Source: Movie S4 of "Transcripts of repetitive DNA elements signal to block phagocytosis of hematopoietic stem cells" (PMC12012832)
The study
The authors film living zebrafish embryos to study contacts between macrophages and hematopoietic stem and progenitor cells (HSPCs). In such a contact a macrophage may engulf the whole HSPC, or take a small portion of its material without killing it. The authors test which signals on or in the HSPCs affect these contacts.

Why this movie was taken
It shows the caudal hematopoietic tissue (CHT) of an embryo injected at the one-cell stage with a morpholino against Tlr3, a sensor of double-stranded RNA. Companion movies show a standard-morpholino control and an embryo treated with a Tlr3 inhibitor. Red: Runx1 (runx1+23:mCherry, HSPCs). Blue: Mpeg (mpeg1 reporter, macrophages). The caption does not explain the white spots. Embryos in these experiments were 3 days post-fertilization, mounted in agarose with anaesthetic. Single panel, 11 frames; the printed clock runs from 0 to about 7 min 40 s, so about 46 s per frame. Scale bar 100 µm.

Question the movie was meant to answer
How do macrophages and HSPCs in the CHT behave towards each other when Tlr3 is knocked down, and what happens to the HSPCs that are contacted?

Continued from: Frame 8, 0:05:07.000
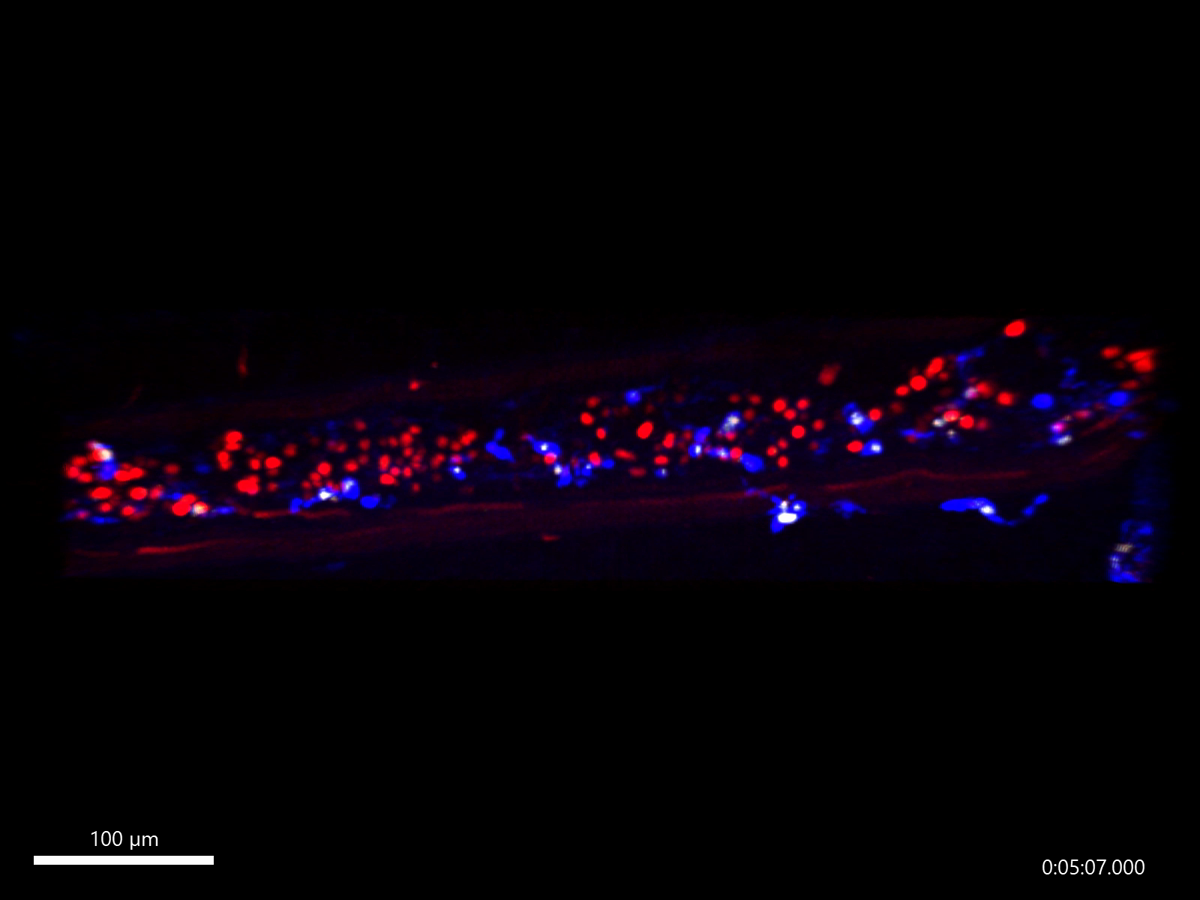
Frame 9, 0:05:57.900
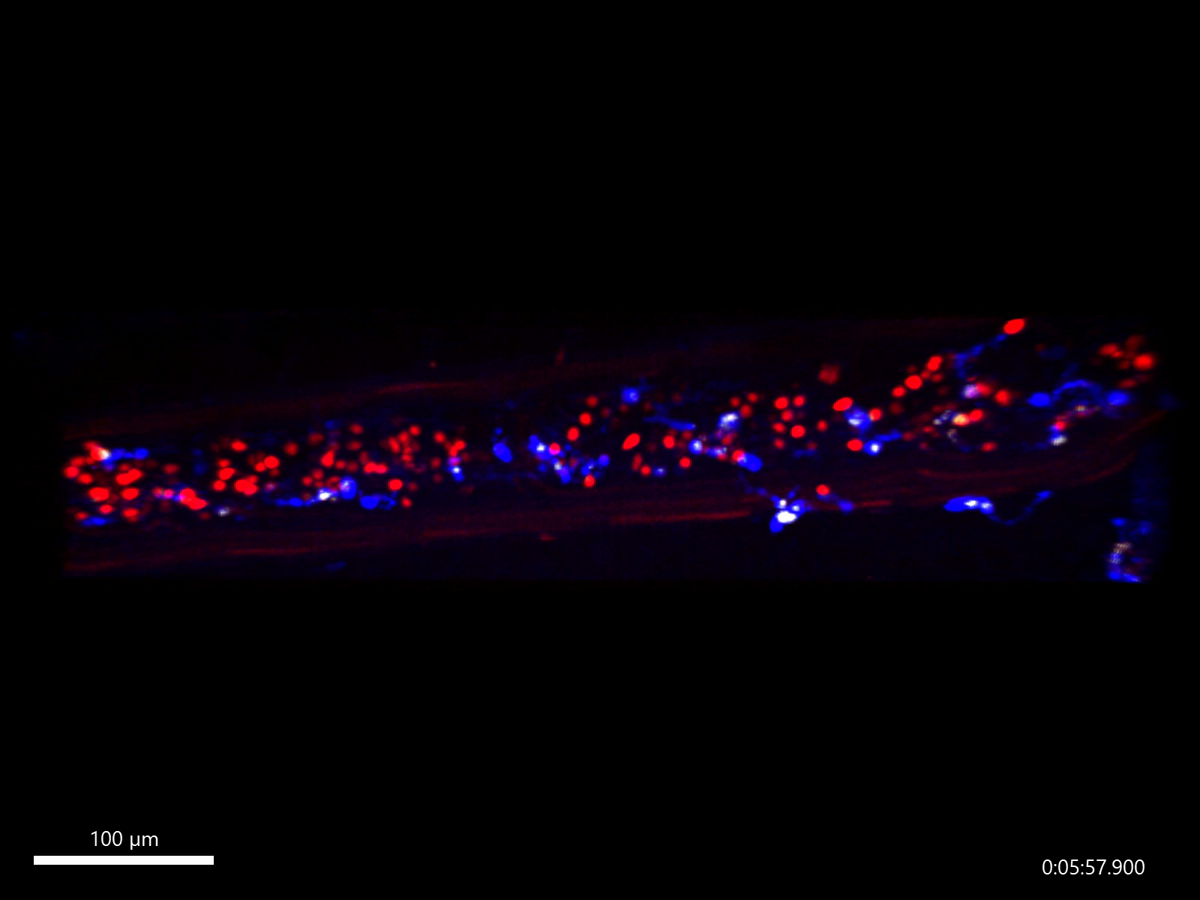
The macrophages are reaching for new HSPCs while others let go, still without a clear engulfment. The clearest reach is at the dorsal edge of the plexus. A thin, faint Mpeg strand has pointed at one bright, elongated HSPC since early in the movie, and macrophage material has now advanced along it: its brighter front was about 28 µm from the HSPC at 3:25 and 16 µm at 5:07, and is now about 2 µm away. A process thickening along a track it already held, probably by actin-driven protrusion, would do this.

In the crowded end, the Mpeg macrophage that had become compact has extended an arm of roughly 20 µm along the plexus, while its pale spot stays beside Runx1. Further along, another pale spot that overlapped Runx1 now lies alone, about 14 µm away. The neighbouring HSPC doublet remains bright and still overlaps Mpeg on its other side, so separation fits better than digestion, although the spot could also be a different one or carry a fragment.

At the opposite end, the exposed Runx1 patch is now distinct between Mpeg and the remaining white spot, which weakens the uptake reading further. Two rounded macrophages there are now bridged by an arch of Mpeg.

Ventrally, a round Runx1 cell appears beside Mpeg, perhaps pausing there from venous flow. Searching continues after Tlr3 knockdown.

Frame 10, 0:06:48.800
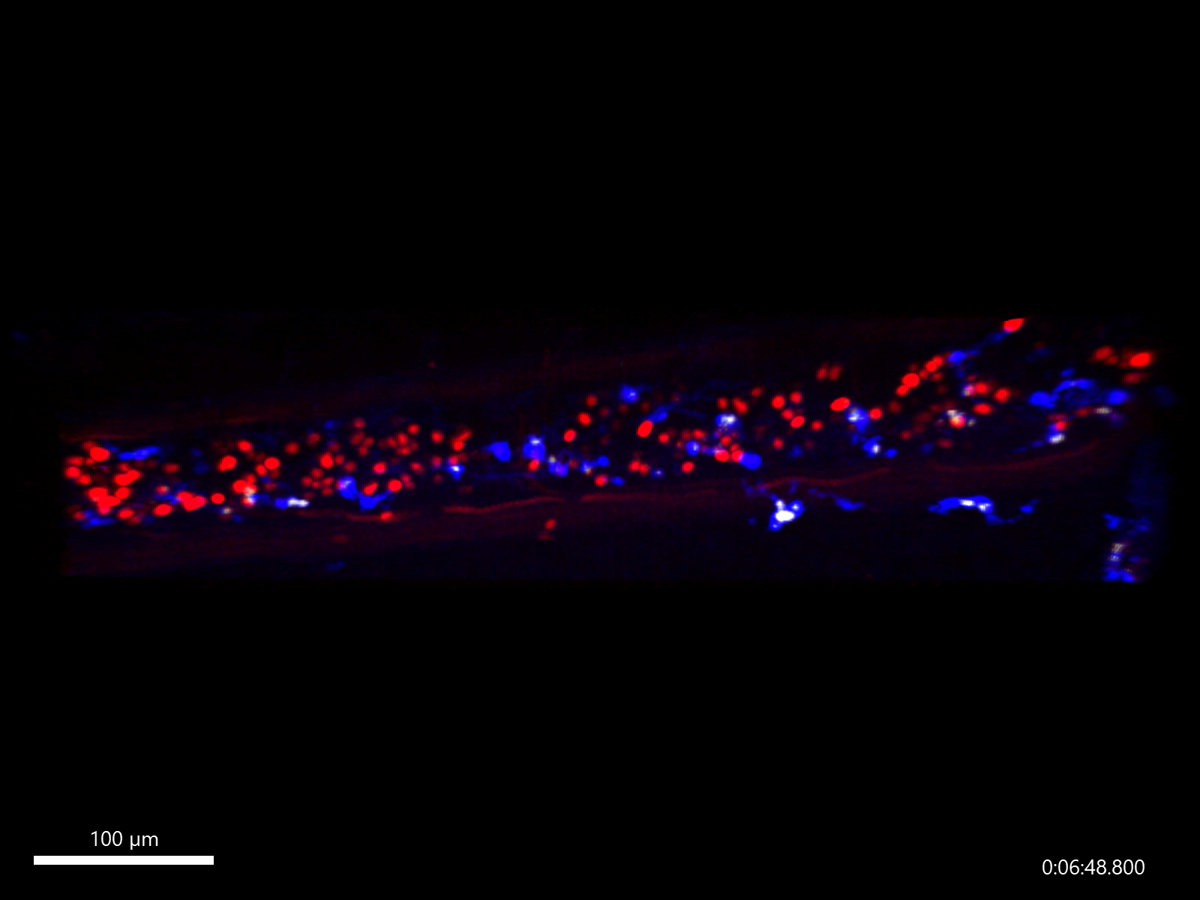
The macrophages are giving up some HSPCs and taking hold of others, with one possible uptake to follow. At the dorsal edge of the plexus, the Mpeg process has arrived: it now touches and slightly overlaps the edge of the elongated HSPC, which stays bright, so the reach has ended in contact, as far as a view without depth can tell.

In the crowded end, the Mpeg macrophage that had reached along the plexus has pulled about 2 µm clear of a Runx1 neighbour it had abutted since early in the movie. That HSPC is as round and bright as before. The pale spot between them is gone, so a contact of some five minutes ended without loss of the whole HSPC; whether the macrophage kept a fragment cannot be seen.

Further along, two Mpeg bodies now join in a V with a bright Runx1 cell in its hollow, a new contact rather than engulfment. An adjacent Mpeg body with a large white spot has shortened, and the spot lies about 14 µm away from where it was. Beyond it, pale signal and Mpeg newly overlap the edge of an HSPC cluster. This could be a bite or cells stacked in depth, so persistence must decide.

The ventral Runx1 cell beside Mpeg has left, supporting a brief pause in flow. Ventral macrophages have again reshaped their arms while keeping their white spots.

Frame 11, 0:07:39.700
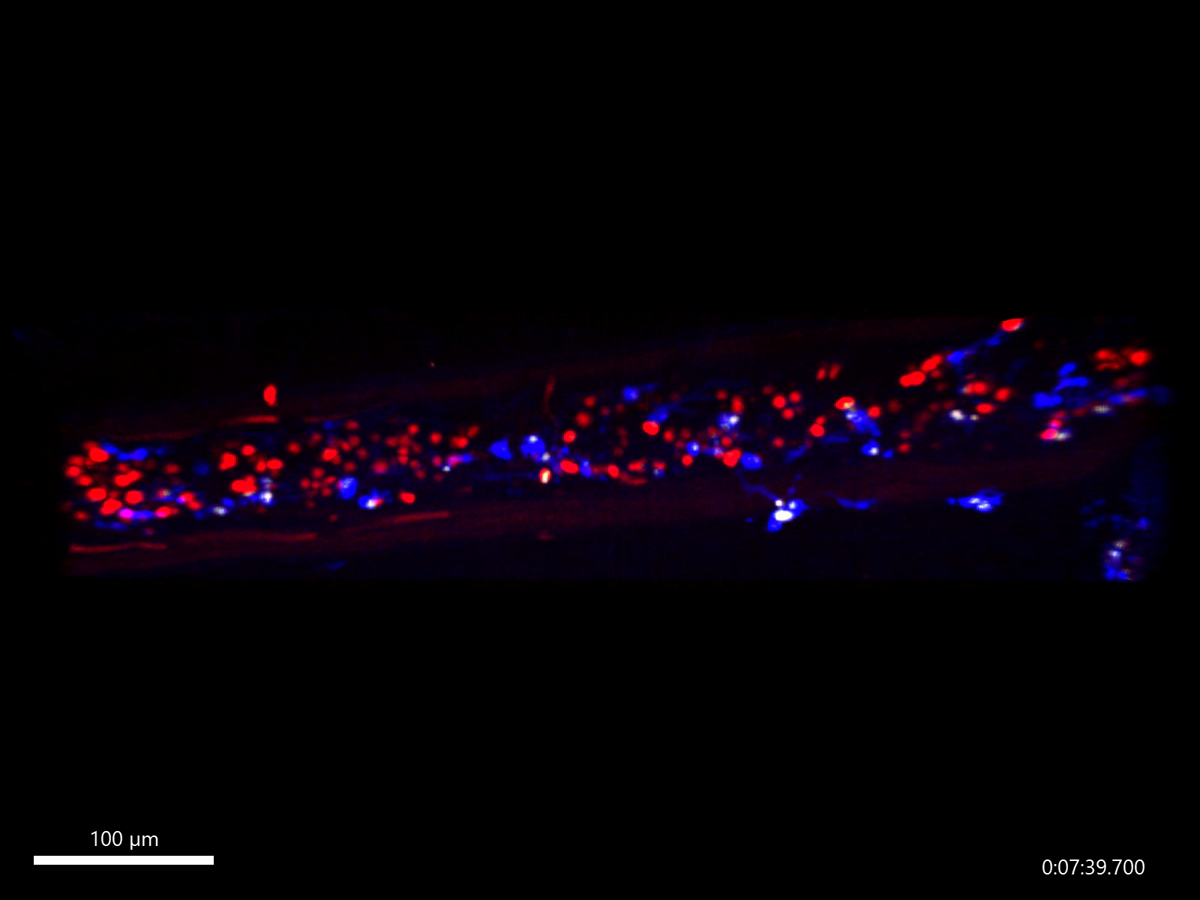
The macrophages have taken hold of HSPCs again, and the movie ends on its best engulfment candidate, unresolved. In the crowded end, an Mpeg body now lies between two Runx1 cells; one, free of Mpeg 51 s ago, now overlaps it across its whole 6–7 µm outline without moving or dimming. Wrapping or swallowing would do this, but so would a macrophage sliding above or below it. An equally full overlap in mid-plexus early in the movie ended with the HSPC free and bright, so this one may be reversible too. The macrophage that had pulled away from its long-held HSPC here has reached back to it.

At the dorsal edge, the Mpeg process still touches the elongated HSPC, and a pale spot now sits at the contact. This could be a cup or a groomed portion, but the spots are a separate signal and the HSPC is partly outside the imaged field.

The HSPC cluster queried last time stays bright, with Mpeg and a pale spot now mostly beside it, so no whole-cell loss is evident; a bite remains possible. The V-shaped macrophage pair has separated. One body now carries a white spot with a small Runx1 patch at its edge, either a fragment or a partly hidden cell.

New dorsal and ventral Runx1 streaks probably mark HSPCs in flow.

Overall, macrophages kept searching and touching HSPCs after Tlr3 knockdown, mostly without visible killing. Whether engulfment or grooming is reduced requires counts against a matched control.

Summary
The CHT is a transient venous niche where lodged HSPCs divide under macrophage surveillance. Throughout, about 120–140 Runx1 cells fill the plexus, with fewer Mpeg macrophages among them. In the second frame (printed 1.6 s, but with as much change as later ~50 s steps), a macrophage already threads between clustered HSPCs. Contacts then vary in length. One HSPC stays at a macrophage's edge in all eleven frames. One in mid-plexus is fully overlapped by Mpeg until 1:43, loses about half of that overlap by 3:25 and stays bright. One in the crowded end is held for about five minutes, let go at 6:48 and touched again at 7:39. Brief uptake candidates do not last: a Runx1 patch (2:34), a pale spot (3:25) and a paler-centred cell (4:16). From 3:25 to 5:57 an Mpeg process advances on a dorsal HSPC and touches it from 6:48. At 7:39, complete Runx1–Mpeg overlap leaves one engulfment candidate unresolved. Intermittent Runx1 streaks probably mark HSPCs in flow.

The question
Partly. After Tlr3 knockdown, macrophages still move, hold HSPCs and release them, and the contacted HSPCs that can be followed stay bright. About 20–30% of HSPCs have Mpeg at or just beyond their edge in any frame, similar to the 20–30% reported for unperturbed embryos (PMC9524573) and to the first three frames of the control movie, so contact is not obviously lost; this is one embryo each, with depth overlap. I saw no clear whole-cell engulfment, but that says little. Normal contacts last up to 45 min, 70% of HSPCs have prolonged contact within 3 h and 13% of those are engulfed (PMC9524573). That predicts only about half an event here in under 8 min. Grooming cannot be judged: small Runx1 fragments and depth overlap look alike, and bright Runx1 cells are saturated. The control movie cannot settle it either, because its HSPCs fade from view by about 4 min. Longer, depth-resolved counts in several embryos are needed. A whole-embryo morpholino cannot show whether HSPCs or macrophages need Tlr3.

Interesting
1. A faint Mpeg strand points at an elongated, bright dorsal HSPC from early on. Its brighter front closes from about 28 µm (3:25) to 2 µm (5:57), then touches the cell (6:48, 7:39). This could be a long-range tether that guides a macrophage to a chosen HSPC, or a cell following a vessel wall. Confidence in the advance is high, in true contact moderate. Faster, thin-section imaging with macrophage-membrane and vessel reporters would test it.

2. One ventral macrophage keeps its body in place from 0:00 to 7:39 while remodelling arms, whereas its neighbour repeatedly changes its whole shape. They could be sentinel and exploratory states, or differ in tissue attachment. Confidence is high for the behaviour, low for the cause. Longer tracking with actin and adhesion reporters could distinguish these.

3. White spots are a third signal, mostly within macrophages and absent from the control movie's display. Ventral ones persist and carry no Runx1 signal, so they are unlikely to be fresh HSPC cargo; autofluorescent phagosomes or an unnamed reporter or dye are possible. Confidence that they are a separate signal is high, in their identity low. The raw channel, a lysosomal dye and embryos lacking the reporters would tell.

